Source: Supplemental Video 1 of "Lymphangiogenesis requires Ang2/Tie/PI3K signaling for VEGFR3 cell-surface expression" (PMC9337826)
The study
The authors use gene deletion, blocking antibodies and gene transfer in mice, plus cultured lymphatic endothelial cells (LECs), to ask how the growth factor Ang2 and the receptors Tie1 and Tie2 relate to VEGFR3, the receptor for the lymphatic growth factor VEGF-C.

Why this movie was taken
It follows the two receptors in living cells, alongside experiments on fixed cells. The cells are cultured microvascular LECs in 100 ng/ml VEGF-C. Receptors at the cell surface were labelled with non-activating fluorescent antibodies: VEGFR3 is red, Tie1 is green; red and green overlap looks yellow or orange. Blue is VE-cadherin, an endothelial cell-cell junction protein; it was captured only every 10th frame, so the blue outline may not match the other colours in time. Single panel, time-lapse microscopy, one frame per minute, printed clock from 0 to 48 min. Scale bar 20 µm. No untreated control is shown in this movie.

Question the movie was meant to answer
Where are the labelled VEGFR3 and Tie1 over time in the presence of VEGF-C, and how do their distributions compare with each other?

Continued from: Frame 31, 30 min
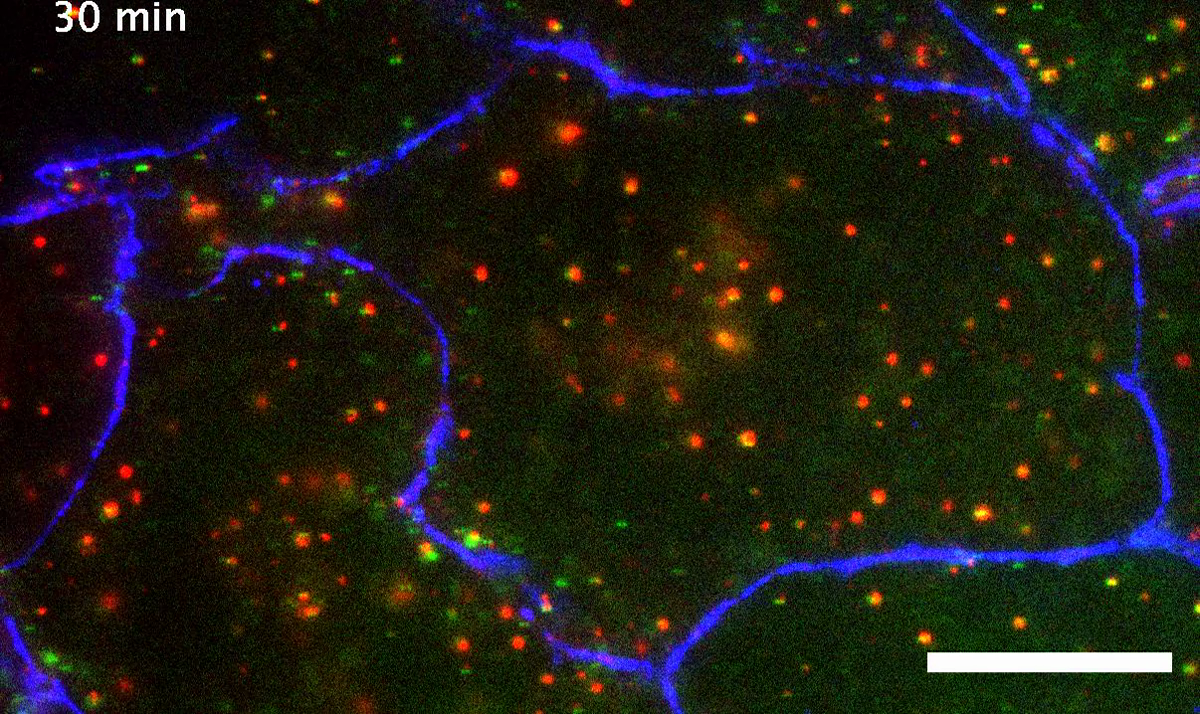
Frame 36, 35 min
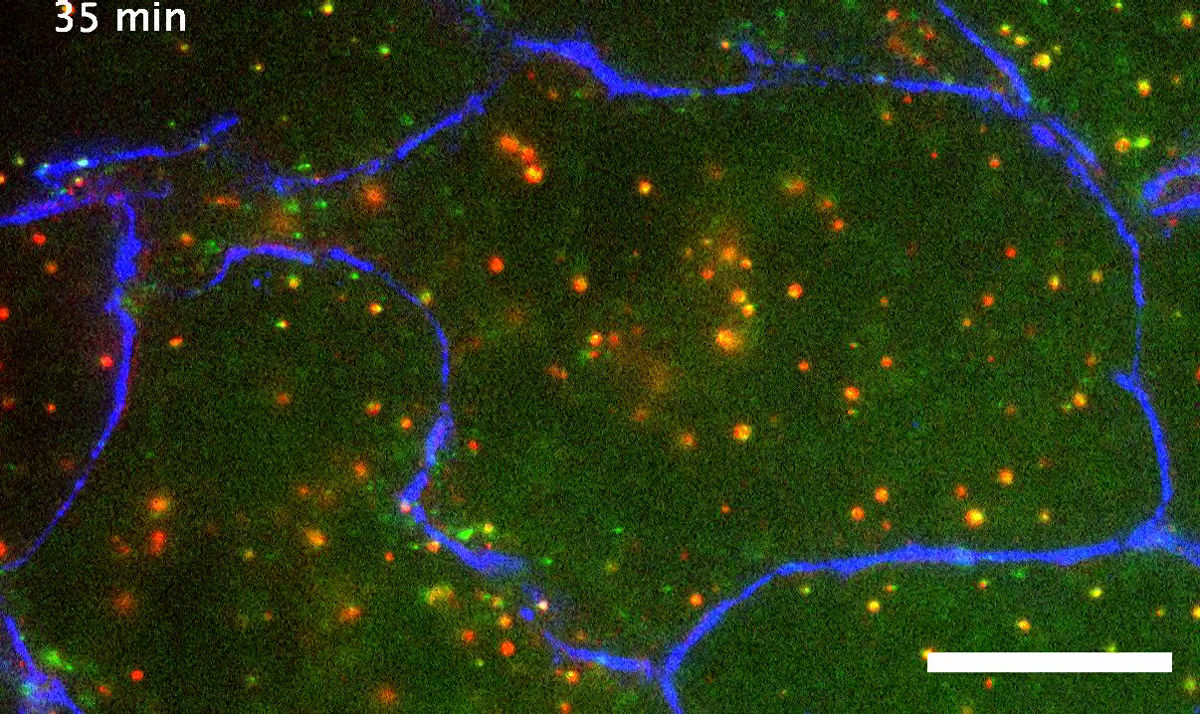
The cells still bring VEGFR3 vesicles together and pull them apart. In the upper central cell, two large bodies about 6 µm apart draw closer; one blurs at 32 min and is lost at 33 min, then an elongated body appears beside the other and resolves into a short chain by 35 min. An endosome extending a tubule, or vesicles lining up on a shared track, could explain this. In the neighbour, VEGFR3 puncta crowd together, appear to part by roughly 6 µm, then approach again. Mid-cell puncta form a more defined string, probably around the nucleus, and most of the string carries Tie1.

More than half of the brightest Tie1 puncta now coincide with VEGFR3. The diffuse Tie1-channel signal is rising, but each spot stands out against its own surroundings, so the rise is not the cause. Some large VEGFR3 bodies hold Tie1 as small bright spots inside a wider VEGFR3 area, as if the receptors occupied different parts of one endosome or several vesicles were packed together. Tie1 spots also persist along the lower-left border, and a hazy patch just inside the neighbour holds both receptors from 32 min.

A faint VEGFR3 line now flanks the neighbour's outer border on its inner side, suggesting this junction is still creeping inward beneath the held VE-cadherin image.

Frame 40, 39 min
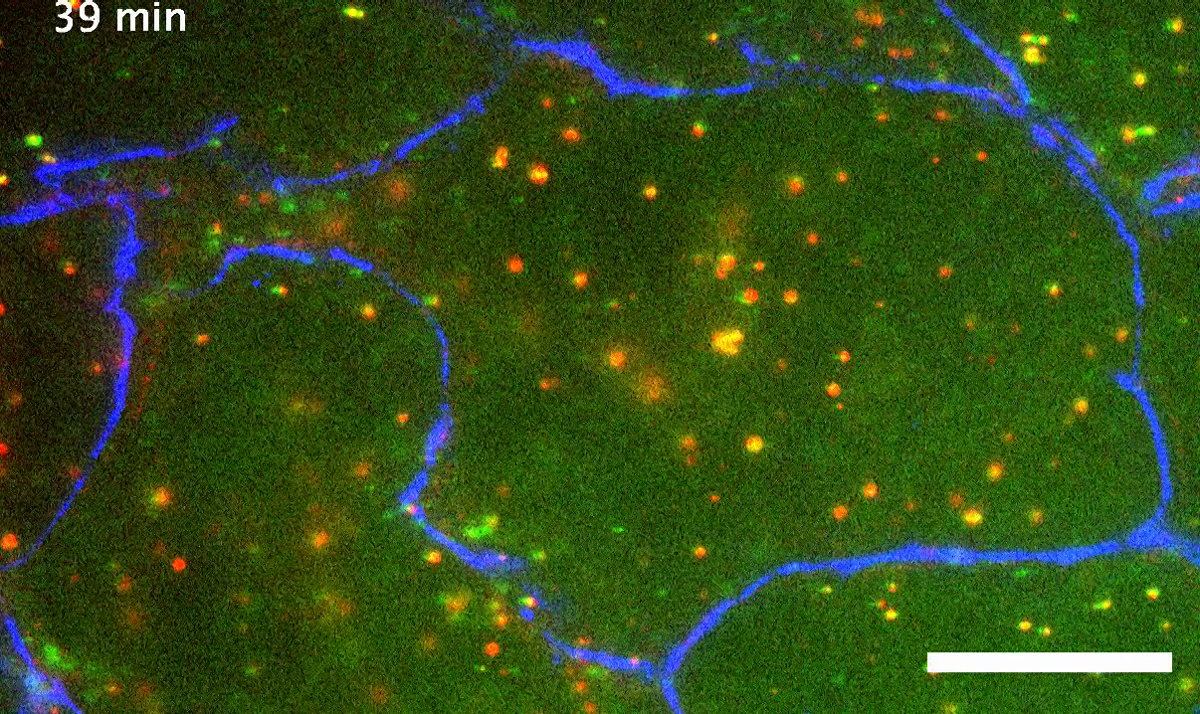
The cells keep sorting VEGFR3 vesicles into shifting groups rather than merging them for good. The short chain in the upper central cell breaks up by 36 min and has spread by 39 min into three puncta about 3 to 6 µm apart. That favours vesicles queued together over the single tubule I offered as one option, although a tubule could have divided.

About three fifths of the brightest Tie1 puncta now coincide with VEGFR3, including the brightest mid-cell body, where the two signals fill much the same area. Sharing is uneven, however. In the neighbour, a VEGFR3-rich body elongates and moves about 2.5 µm away from a larger, double-positive one that barely shifts, and it stays nearly VEGFR3-only. Two such bodies side by side under the same diffuse signal show that the cell has endosomes of different composition, and that neither background nor uniform bleed-through produces the overlap.

Tie1 spots along the lower-left border draw into a compact clump by 38 to 39 min, again reorganising locally.

The VEGFR3 line inside the neighbour's outer border moves progressively to nearly 2 µm from the held VE-cadherin image, strengthening the case that this junction is still creeping inward and retains some VEGFR3.

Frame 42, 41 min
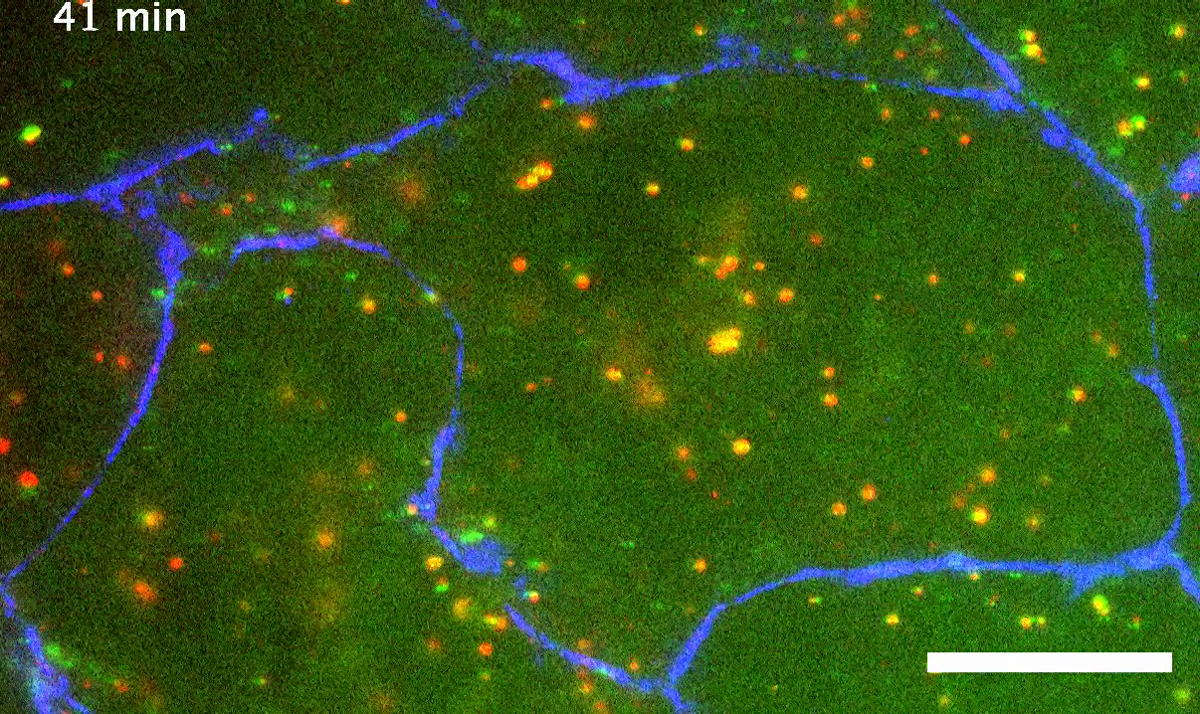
The cells keep a little VEGFR3 at junctions that are themselves moving. VE-cadherin, renewed at 40 min, puts the lower-left neighbour's outer border about 2 to 4 µm further inward along its upper half, onto the VEGFR3 line that had drifted off the held outline. This confirms the inward creep inferred earlier, and shows that this line was junctional receptor rather than internalised VEGFR3. On the renewed outline as a whole, however, the VEGFR3 excess is only about a third of its level at 0 min. At the neighbour's upper corner, separate VE-cadherin strands now converge, leaving only faint mesh; this fits an overlapping contact being rearranged. The lower-left border, by contrast, is still interrupted, with VE-cadherin piled into a thick patch beside the break.

VEGFR3 vesicles stay mobile: two upper central bodies close from nearly 4 to about 1.5 µm apart, both carrying Tie1, while a large one beyond the neighbour seems to reach its border at 40 min, then retreat. Double-positive puncta remain the commonest kind of Tie1 punctum, at about three fifths of the brightest.

Tie1's compact clump loosens slightly but still flanks the lower-left VE-cadherin, so it is genuinely near the junction.

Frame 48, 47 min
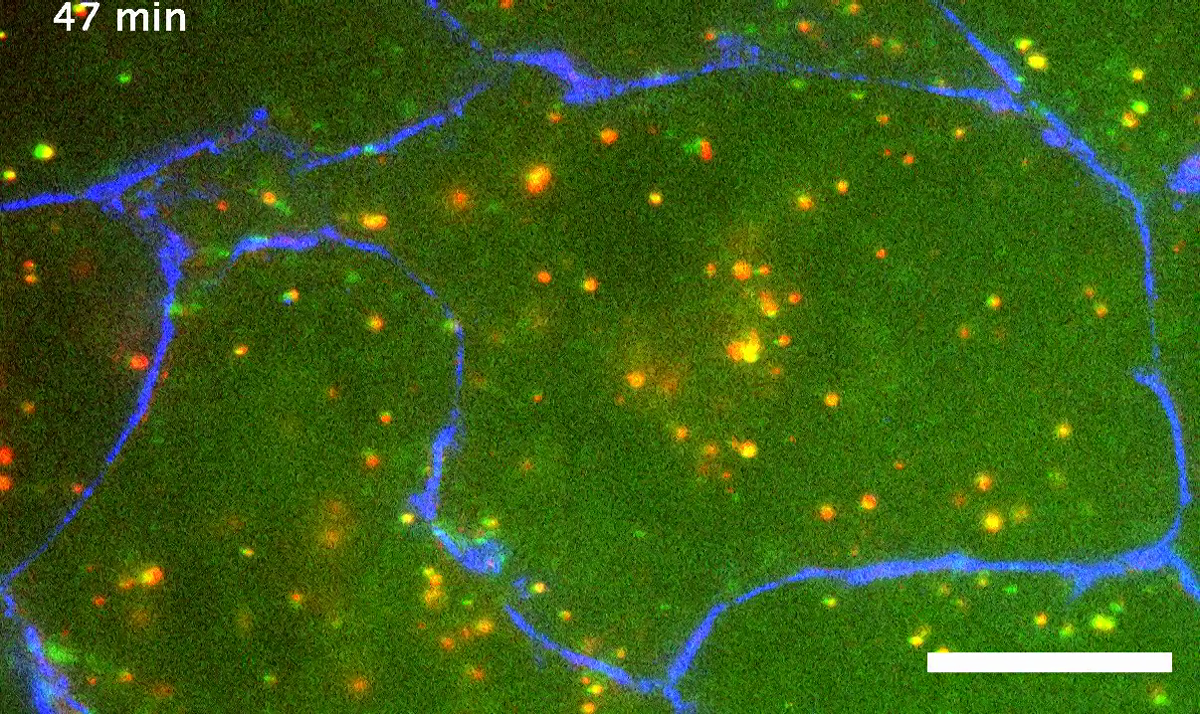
The cells go on gathering VEGFR3 vesicles, most of which now carry Tie1. In the upper central cell, the paired double-positive bodies stay side by side for about five minutes, then become one rounder body at 47 min, either by fusion or by lining up in depth. In the neighbour, two bodies nearly 6 µm apart close to about 3 µm by 43 min. The mid-cell group remains clustered, probably perinuclear, and its brightest body holds both receptors throughout.

About three fifths of the brightest Tie1 puncta coincide with VEGFR3, much as at 39 to 41 min, so the overlap has stopped rising. One mobile upper punctum alternates between overlapping VEGFR3 and Tie1 signals and a side-by-side pair (42, 45 and 47 min). If the two channels were recorded one after the other, a single moving vesicle would look like this; two touching vesicles could too. Channel bleed-through could not, because the Tie1 signal would then stay on top of VEGFR3.

Tie1 at the lower-left border now lies over the VE-cadherin patch it flanked at 41 min. Tie1 may have shifted, or the junction may have moved beneath its held image. A local Tie1 pool thus survives at this border, alongside the vesicular one.

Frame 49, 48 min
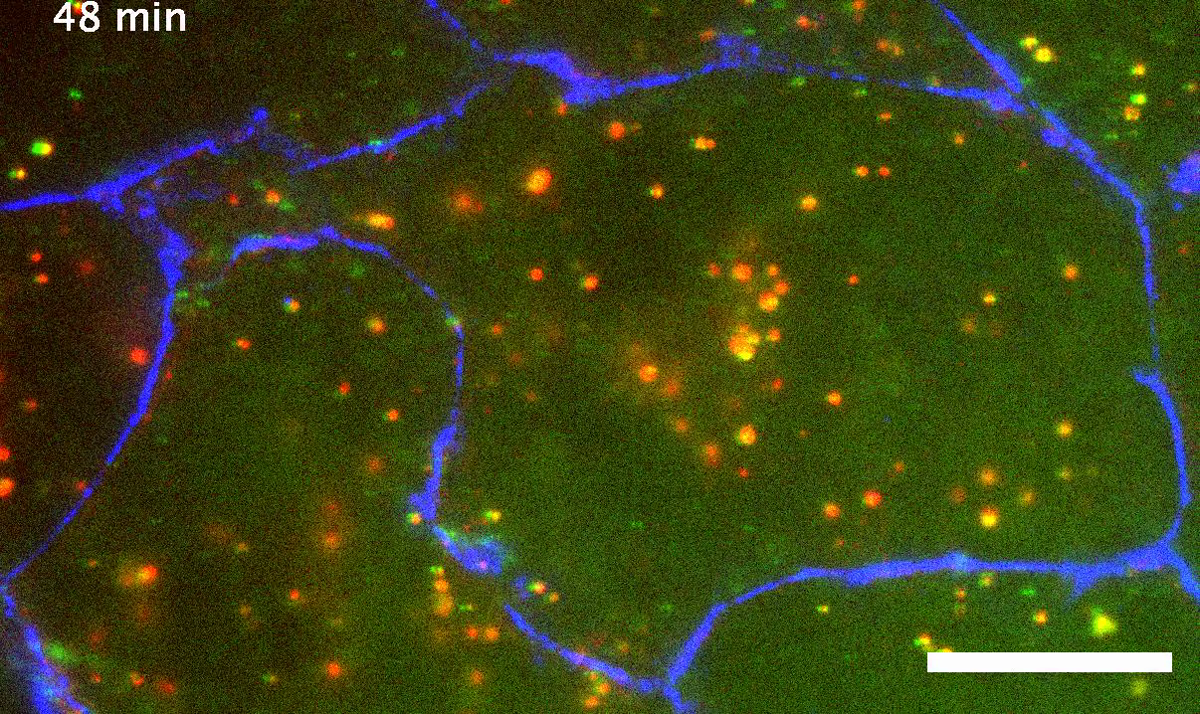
The cells end the movie still moving VEGFR3-bearing vesicles, although the sharing of vesicles with Tie1 has levelled off. In this last minute, two VEGFR3 puncta in the left-hand cell part from about 1 to nearly 2 µm, while the rounder body in the upper central cell remains single, so fusion or close stacking both remain possible. The mid-cell group stays clustered, with only small rearrangements.

The upper two-receptor punctum overlaps again at 48 min. Tie1 sits about 0.15 µm to the same side of VEGFR3 in most paired puncta, a small common channel offset rather than paired vesicles. About three fifths of the brightest Tie1 puncta and about three quarters of the brighter VEGFR3 puncta register both receptors, so shared, probably endosomal compartments are now the usual state. A minority stay nearly VEGFR3-only.

Tie1 still lies at the lower-left border, near a small VEGFR3 spot, although the VE-cadherin there is eight minutes old. Compared with 0 min, VEGFR3 puncta are about half as many and about twice as large. Most of the missing ones lay within 3 µm of a junction, as expected if peripheral receptor was gathered into fewer, deeper endosomes. Bleaching, degradation or loss of focus could contribute. Without a control, VEGF-C's contribution stays unresolved.

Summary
These lymphatic endothelial cells gather VEGFR3 and Tie1 into shared mobile vesicles while keeping a joined, remodelling sheet. At 0 min, VEGFR3 lies along VE-cadherin junctions and in many small puncta, and Tie1 forms separate puncta, about three quarters of them within 3 µm of a junction. Junctional VEGFR3 then declines at every renewed VE-cadherin image, to about a third of its starting excess at 40 min. VEGFR3 puncta halve in number and double in area, mainly by loss of small ones near junctions, as expected of endocytosis and endosome consolidation. Vesicles run, pause, cluster and separate, which suggests motor-driven transport. A mid-cell, probably perinuclear group builds up from about 9 to 30 min and then persists.

Tie1 joins these compartments progressively. The share of bright Tie1 puncta coinciding with VEGFR3 rises from about 9% at the start to 28% near 10 min, half by 24 min and 60% from 39 min, against 2 to 3% expected by chance. Some Tie1 stays at the central cell's lower-left border, regrouping locally. VE-cadherin updates show uneven junction movement: the lower-left neighbour's outer border ends roughly 5 µm inward in places, and the lower-left border is interrupted at 30 and 40 min.

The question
Largely answered for location. VEGFR3 shifts from junctions plus small puncta to mainly larger, probably endosomal puncta, with a weak junctional remnant. Tie1 begins mostly separate and junction-flanking, then increasingly co-localises with VEGFR3 in vesicles, levelling off at about 39 min, while a local pool persists at the lower-left border. The gain is not produced by the changing diffuse signal: it is seen against each spot's own surroundings and continues when that signal is low. Nor does constant bleed-through fit, because VEGFR3 puncta of matched brightness gain about fourfold in Tie1 and some stay nearly VEGFR3-only. Whether the receptors share a membrane, a complex or only an endosome is below this resolution. Without an untreated control or endosome marker, the movie cannot show that VEGF-C caused this, or that the puncta are internal. Loss of separate Tie1 could also include ectodomain shedding, which VEGF triggers within minutes in other endothelial cells (PMC3250418).

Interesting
1. Tie1 at the lower-left border falls by about half by 16 to 18 min, then partly recovers by 30 to 32 min, around the time VE-cadherin there is first seen interrupted. Tie1 might be recruited to, or influence, remodelling contacts. Confidence is low, from one border. Test: synchronous imaging of many junctions, with and without Tie1 knockdown.

2. Neighbouring cells diverge in receptor balance. VEGFR3 puncta carry similar relative Tie1 in all cells at 0 to 2 min, but by 23 to 25 min those in the upper-right and lower-right cells carry roughly twice as much as the central cell's and more than three times the left-hand cell's. Uneven illumination alone would not appear with time, so expression or sorting may differ, but few puncta per cell were available. Confidence is low to moderate. Test: ratios over many cells, plus total-receptor staining.

3. Double-positive vesicles gather mid-cell. Other work reports both lysosomal degradation of VEGFR3 after VEGF-C and Ang2/Tie/PI3K-dependent recycling of endosomal VEGFR3 to the surface (PMC11880633), so shared endosomes could be where that choice is made. Confidence is moderate for gathering and low for fate. Test: Rab11 and LAMP1 markers, a nuclear dye, surface-quench recycling assays and lysosome inhibition, with and without VEGF-C, Ang2 blockade or Tie1 knockdown.

